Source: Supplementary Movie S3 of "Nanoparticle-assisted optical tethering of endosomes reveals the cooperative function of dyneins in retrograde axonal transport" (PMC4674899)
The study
The authors grow dorsal root ganglion (DRG) neurons in microfluidic chambers, apply fluorescent nanoparticles coated with wheat germ agglutinin (WGA) to the axon terminals, and film the endosomes that take them up and are carried by dynein motors along the axon towards the cell body. They compare particle types and laser powers.

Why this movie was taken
It belongs to the part testing how laser illumination power relates to the motion of endosomes carrying fluorescent iron oxide nanoparticles (INPs). It is live oblique-illumination fluorescence imaging of an axon segment far from terminals and cell bodies. The single grey channel shows nanoparticle fluorescence, so the bright spot is an INP-containing endosome; the axon itself is not labelled. There is one panel, with a white scale bar of unstated length and a red arrow added by the authors in some frames. Particle size, laser power and frame rate are not given for this file, and no clock is printed.

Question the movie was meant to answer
How does an INP-carrying endosome move along the axon over time under laser illumination?

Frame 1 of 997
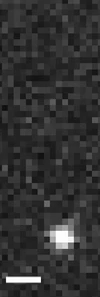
A sensory neuron is carrying cargo it swallowed at its axon terminals back toward its cell body. In DRG neurons, WGA binds sugar chains on membrane glycoproteins, so WGA-coated iron oxide particles are taken in by endocytosis and end up enclosed in endosomes. From other work, axonal microtubules point their plus ends toward the terminal, and dynein, with dynactin and adaptors, burns ATP to walk the endosome toward the minus ends and so toward the soma. Such runs are typically broken by pauses, when motors detach, meet obstacles or are opposed by kinesins. The experiment asks whether illumination alters this motion; iron oxide absorbs light, so local heating that speeds dynein's ATPase cycle or thins the cytoplasm is one plausible link, but photodamage could act the other way.

At this moment one INP-containing endosome lies near one end of the imaged segment, with no other comparable cargo along the stretch. Its signal is strong and compact, consistent with several particles sharing one compartment, although blur hides the endosome's true size. The unlabelled axon and its microtubule track are invisible, so the endosome's path will have to reveal them. A single frame cannot tell whether dynein is pulling it or it is paused.

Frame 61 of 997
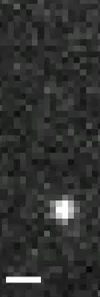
The endosome is under way: motors are moving it along the axon by a little over three-quarters of a scale-bar length, with almost no sideways drift. That one-way, axial displacement fits motor-driven transport along a microtubule better than free diffusion, which would wander back and forth. The direction is presumably toward the cell body, making dynein the likely motor, although nothing in view marks the soma.

The pace is uneven. The endosome creeps forward at first, nearly stalls from about frame 21 to 41, then picks up speed, covering almost half of its total advance in the last ten frames. The slow stretch could reflect few engaged dyneins, a tug from kinesin, or crowding by neighbouring organelles and filaments; the speed-up would then follow when more dyneins engage or the obstacle is passed. Laser warming is a weaker explanation for this change, because steady illumination should not by itself produce a stall and then a run. The signal stays compact, so the particles are travelling together.

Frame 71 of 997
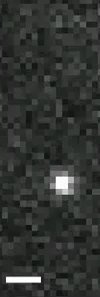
Dynein, if it is the motor as presumed, is now carrying the INP endosome in a fast run that is still gathering speed. The endosome advances about three-quarters of a scale-bar length in ten frames, nearly as far as in the first sixty and a little over twice the distance of the preceding ten. It keeps the same direction and line, with no pause or reversal, and its pace roughly doubles on the way, from about 0.05 to 0.1 bar per frame.

The late speed-up has therefore grown into a true run rather than a brief lurch. Probably the endosome has cleared whatever held it back, or several dyneins now share the load: in other work, motor teams keep cargo on the track when one motor lets go, and drag per motor falls. Reduced kinesin opposition would look the same. A change this steep over so few frames points to the motors or to a local release of load more than to laser warming. Warming could still raise the running speed, but without a lower-power comparison this run cannot show that.

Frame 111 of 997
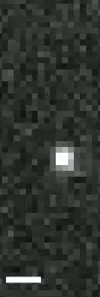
The endosome's fast run stalls and gives way, and then the motors start it again. It gains about 0.45 scale-bar length by frame 85, slowing almost to a stop, then slips back about 0.4 bar by frame 91, nearly to where it started. It holds there until frame 95 and then moves off briskly, ending about 0.7 bar ahead. Because of the slip, it gains slightly less in these forty frames than in the preceding ten.

The backward step covers its distance in about six frames, roughly the pace of the forward run, and stays on the same line, too far for flicker. A slowing advance followed by a quick return is what dyneins pulling against a growing load would give: they slow as the load rises, then let go, and whatever was stretched pulls the cargo back. In other work, minus-end-directed lipid droplets held in an optical trap fall back to its centre when they detach from the microtubule and then try again (PMC4976208). Kinesins on the same endosome taking over briefly would look similar, and with no fixed landmark in view a brief shift of the sample cannot be excluded. The prompt renewed advance suggests that dyneins re-engaged. Steady warming alone would not readily explain a reversal.

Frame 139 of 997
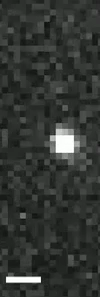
The endosome's renewed advance has run out, and the cargo is now paused. It gains about 0.4 scale-bar length after frame 111, most of it by frame 120, then slows and stays within about a pixel of one place from frame 125 to 139. Unlike the earlier stop, this one brings no clear backward slip.

Holding position this steadily suggests that the endosome is still attached or confined, rather than drifting free in the cytoplasm. Dynein may be stalled against an obstacle such as another organelle or a microtubule end, or balanced by opposing kinesins; a tether to the cytoskeleton would also hold it. The gradual slowing fits a rising load, but so few frames cannot separate these possibilities.

The INP signal also grows brighter and broader, probably because the endosome moves into better focus or illumination; no second cargo is seen joining it. The pause shows that illumination does not keep this transport running continuously.

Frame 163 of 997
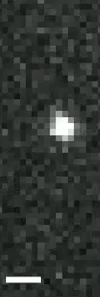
The endosome leaves its pause and creeps onward in the same direction, gaining a little under half a scale-bar length in 24 frames, about a quarter of the pace of its fast run. Half of that gain falls between frames 143 and 151; after a very short hold the cargo creeps on steadily, at a slower pace, to frame 163. No backward slip or sideways shift appears.

Whatever held the endosome was therefore temporary, which argues against a permanent tether or a final dead end on its track. Probably dynein is still pulling against a load, such as crowded organelles or engaged kinesins, or short runs are being broken by brief detachments. In other work, dynein slows as opposing force rises, so a creep like this could reflect few active motors. Slow sample drift could mimic it, as no landmark is visible. Steady laser warming alone would not explain the change of pace.

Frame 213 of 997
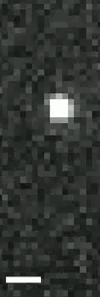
The endosome stalls again, then resumes its slow creep in the same direction. It stays within about half a pixel of one place from frame 163 to 180, so the gain after frame 159 was not the start of a lasting run. It then advances in every sampled interval, slightly faster toward the end, gaining about half a scale-bar length by frame 213. That is roughly a fifth of the pace of its fast run.

Repeated stalls followed by slow forward motion suggest a persistent load rather than one obstacle cleared for good. Probably a few dyneins are stepping against drag from crowded organelles or engaged kinesins, and the mild late quickening could mean more motors engaging. Brief detachments too short to resolve would look similar, and slow drift remains possible. Sideways displacement stays under a pixel, giving no evidence of a switch to another track. If illumination is steady, it is not keeping the endosome at its earlier speed.

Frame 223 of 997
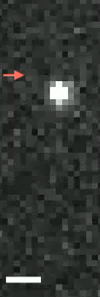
Whatever was loading the endosome has partly eased, and its motors are carrying it forward faster. It gains a little over 0.4 scale-bar length in ten frames, three to four times the pace of the preceding creep but still little more than half that of the fast run. The pick-up begins just before this interval opens, is strongest in its first few frames, and then continues at a lower but steady pace without a pause.

The mild quickening noted before has therefore strengthened, which fits additional dyneins engaging or kinesin opposition weakening. Passing a crowded stretch would do the same. The endosome shows no clear reversal or abrupt sideways shift, so it is probably still following the same track. Slow steady sample drift alone fits this change of pace less well. Warming remains possible, but constant illumination would not by itself explain why the endosome accelerates now. It has not yet reached the level of the authors' arrow, so what that position marks remains open.

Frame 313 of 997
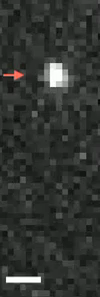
The endosome's motors now work against a load that stops them, and the cargo begins to advance, stall and snap back. It gains about a quarter of a scale-bar length by frame 237, slowing as it goes, and then stands nearly still until frame 251. It falls back about 0.35 bar within two frames and half a bar by frame 257. It climbs again by about half a bar to frame 279, drops nearly 0.4 bar by frame 285, and then advances more than 0.6 bar to the arrow's level at frame 313, again slowing toward the end.

The shape matters more than the reversals themselves: forward motion decelerates to a plateau, whereas backward motion is sudden. That is how a dynein team would behave when pulling against something springy, such as a tether, or filaments and organelles that give way: it slows as the force builds, holds at stall, then lets go together. In other work, late phagosomes pulled against an optical trap show repeated minus-end-directed stalls (PMC4752818). Kinesins briefly taking over, or sudden shifts of the sample, could also move the cargo back, but would not explain why each fall follows a slowing. Steady warming would not explain the cycle.

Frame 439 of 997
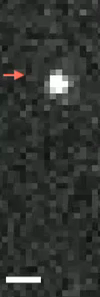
The endosome is held in a repeating cycle in which dyneins pull it forward to a stall and then lose it, so net transport stops around the arrow's level. Five times it climbs to a similar limit, at about frames 325, 357, 377, 413 and 427, and each time it falls back. The first three falls cover a half to about 0.7 scale-bar length in four frames, whereas each climb takes some 15 to 30 frames and slows as it nears the limit. The largest, after frame 357, goes more than twice as fast as the early forward run. The fall after 413 is only about a quarter of a bar, and the last, to frame 439, is more gradual. The cargo ends about a quarter of a bar behind where it was at frame 313.

Falls this quick look like elastic recoil after a whole dynein team lets go, because a kinesin-driven run would be expected to resemble a forward run in pace. The smaller and slower falls could be partial detachments, with some dyneins still holding. The prompt new climbs suggest that dyneins rebind quickly. What supplies the restoring pull is unseen; a tether to the cytoskeleton or a jammed organelle would do, and sudden sample shifts are not excluded here. Motors are plainly still working under illumination, and the arrow probably marks this site.

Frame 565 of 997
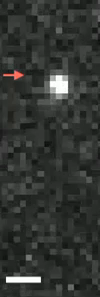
Dyneins keep pulling the endosome to its limit and losing it: it completes four more climbs, ending near frames 447, 479, 501 and 531, each followed by a fall. Most falls take back 0.3 to 0.4 scale-bar length, but the one after frame 501 is only about 0.2 bar, and the climb resumes from there to the farthest point so far. After frame 531 the cargo drops a third of a bar within two frames and then slides back slowly for about twenty more; a short recovery to frame 559 is lost almost at once.

The shallow fall suggests that only some of the engaged dyneins let go, leaving enough to hold the load, whereas the two-stage retreat would fit a rapid recoil followed by slow relaxation or slipping of the remaining attachments. The climbs stop at much the same level every time, which favours a local load that grows with distance over an even tug-of-war with kinesins.

A second, much dimmer cargo enters from the rear at about frame 510 on a parallel line and moves the same way, covering well over a bar and a half by frame 565 while the first endosome goes nowhere. Retrograde-type movement therefore continues under the same light, so the arrest belongs to this endosome or its surroundings.

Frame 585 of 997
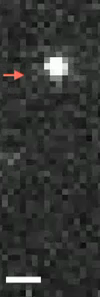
Dyneins are winding the endosome forward again after its rest at the rear of its confined stretch. It holds until about frame 569, then advances nearly 0.6 scale-bar length by frame 585, slightly under half the pace of its fast run and slower over the second half than the first. It passes the arrow's level with no clear reversal.

This is the familiar loading stroke: it begins briskly, then slows as the resisting pull grows, and even so it is several times slower than the falls that end such strokes. The rest before it probably reflects a wait for enough dyneins to rebind and pull together. The endosome is now about at its earlier forward limit, so escape is not shown.

The dim second cargo advances more than three-quarters of a bar in the same twenty frames, on its own line and still behind the first. It carries much less signal, so probably fewer particles, and nothing seems to hold it. Two cargoes moving at different paces cannot both be explained by sample drift.

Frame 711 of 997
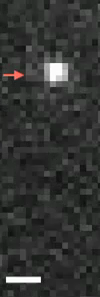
The endosome does not escape: its dyneins carry it to its farthest points yet and still lose it, while a second cargo passes it by. The first endosome peaks at frame 593 and falls back nearly half a scale-bar length within two frames. It climbs back by frame 617, drops a third of a bar after 623, climbs to 641, drops again, and then works up to a plateau at about frames 679 to 691. One more fall of about 0.45 bar follows, and by frame 711 it has recovered more than half of that.

The dim second cargo moves alongside, a little over a bar to one side. It pauses at about frames 611 to 629, still behind the first endosome, overtakes it near frame 640, and leaves the far end of the field around frame 685. It keeps creeping forward while the first endosome snaps back at 593 to 595, and stays put through the fall at 623 to 625. Those falls are therefore real movements of one endosome and not shifts of the sample.

Whatever holds the first endosome is local: the neighbouring track, in this axon or one beside it, stays open, and dynein there still works under the same light. A tether or a jam, with recoil when the dynein team detaches, is the likeliest explanation; kinesin bursts would have to be faster than the cargo's own early run.

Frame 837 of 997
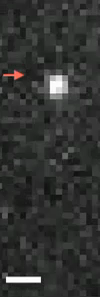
The endosome's dyneins hold their pull for longer but still lose it, so the cargo makes two more cycles and ends about 0.4 scale-bar length behind where it was at frame 711. It reaches its usual limit by frame 733, drops more than 0.4 bar within two frames, and slides back a further quarter of a bar by frame 753. It then climbs about 0.65 bar, slowing toward frame 785, and stays near its limit to about frame 801. Another fall of about a third of a bar in four frames is again followed by a slow slide, and from frame 823 the cargo barely creeps.

Both retreats have two stages, a snap and then a slide. Probably most dyneins detach at once and the stretched load recoils, after which the last attachments slip or the surroundings relax. The long plateaus suggest that the team can stay bound at stall; in other work, LIS1 and NudE lengthen dynein's force production as a trapped cargo makes repeated attempts (PMC4976208), but nothing here reports those proteins. The slow restart after 823 hints that fewer dyneins are rebinding. Motors remain active under illumination, without net transport.

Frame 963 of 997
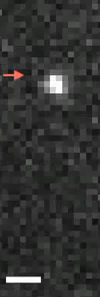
The endosome completes one long, slow cycle of pulling and release, which leaves it almost where it was at frame 837. It creeps forward nearly half a scale-bar length to about frame 890, sags a little, and then falls half a bar between frames 905 and 909. It slides a further tenth of a bar to frame 925 and has recovered about a quarter of a bar by frame 963, all on the same line.

The climb takes about fifty frames and the fall only four, so the cycle keeps its character of slow loading and sudden release. Dyneins are probably pulling up to stall and then letting go together, and elastic recoil carries the cargo back. The climb is now about a third of the pace of the earlier ones, and the recovery afterwards is slower still. Fewer engaged dyneins, lower ATP, a stiffer load or accumulating photodamage would all slow it, and the frames cannot choose between them. The INP signal is also weaker by the end, which bleaching or a small change of focus would explain. Warming, if present, is not overcoming whatever confines the endosome.

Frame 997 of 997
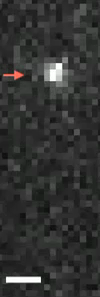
The endosome's motors wind it forward once more, and the movie ends with the cargo still on its confined stretch. It gains about a third of a scale-bar length in a slow, nearly even creep, roughly an eighth of the pace of its fast run, with no fall. By the end it has just passed the arrow's level but remains short of its farthest earlier points, so escape is not shown.

This continues the slow recovery from the last release, which fits a few dyneins pulling against the same local load; slow sample drift could also produce so small a shift. Recovery now takes far longer than in the first cycles. Overall, this endosome makes directed early progress and then spends most of the movie being pulled to a limit and snapped back. Illumination therefore neither abolishes movement nor guarantees processive transport here; whether its power alters dynein's speed requires comparison across many endosomes.

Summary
A DRG neuron carries swallowed WGA-coated particles in endosomes along its axon, presumably toward the cell body by dynein, although neither motors, microtubules nor soma are visible. The INP endosome creeps and nearly stalls (frames 21-41), then accelerates into its fastest run (frames 61-71, about three-quarters of a scale-bar length in ten frames). It slows, slips back at frames 85-91, advances again, pauses at 125-139 and creeps on. From about frame 251 it enters a repeating cycle: it climbs ever more slowly to a stall, then snaps back a third to two-thirds of a bar, often within two to four frames. About seventeen such cycles follow, and after frame 325 there is no lasting gain; it finishes about four and three-quarter bars from its start. Most likely a dynein team pulls against an elastic load such as a tether or jam, stalls, detaches and rebinds. Meanwhile a much dimmer cargo on a parallel line crosses the field in the same direction (about frames 510-685) and overtakes it near frame 640.

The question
The endosome moves directionally but intermittently, then is held in place while still being pulled. Frames 1, 139 and 313 show the advance; frames 357 and 361, or 593 and 595, show the snap back. The movie answers clearly how this endosome moved, but only partly how illumination relates to motion. Both cargoes move while being imaged, so light does not abolish transport, and the passing cargo shows that the arrest is local. Without the laser power, frame rate, scale-bar length or a comparison at another power, the movie cannot show whether light speeds, slows or stops dynein, or give an absolute speed.

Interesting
First, advances and retreats differ in kind. After frame 240 the endosome often falls back more than a quarter of a bar in four frames but never advances that far in four. The largest fall (357-361) is more than twice as fast as the best forward run averaged over ten frames, which favours recoil after dynein detachment over a kinesin-driven run. The asymmetry is clear, the cause is inferred. An endosome in the paper's Movie S4 shows the same pattern while a neighbouring spot hardly moves. In other work, trapped cargoes show dynein stalls, and fall back to the trap centre on detaching (PMC4752818, PMC4976208). Acute dynein or kinesin inhibition would test it.

Second, the second cargo passes while the first is held, and keeps creeping or stays still as the first snaps back. This excludes sample shift for those falls and points to something local. Whether both share one axon is unknown; labelled microtubules and mitochondria would show what the first is caught on.

Third, the last climbs, after frame 823, are about a third as fast as earlier ones, and the last complete cycle is the longest. Photodamage, falling ATP, loss of dyneins or a stiffer load could each explain this; I am very unsure, because it is one endosome. Many endosomes should be compared across laser powers and exposure times, with light-off intervals and cargo lacking iron oxide: slowing tied to dose rather than place would favour a light effect.

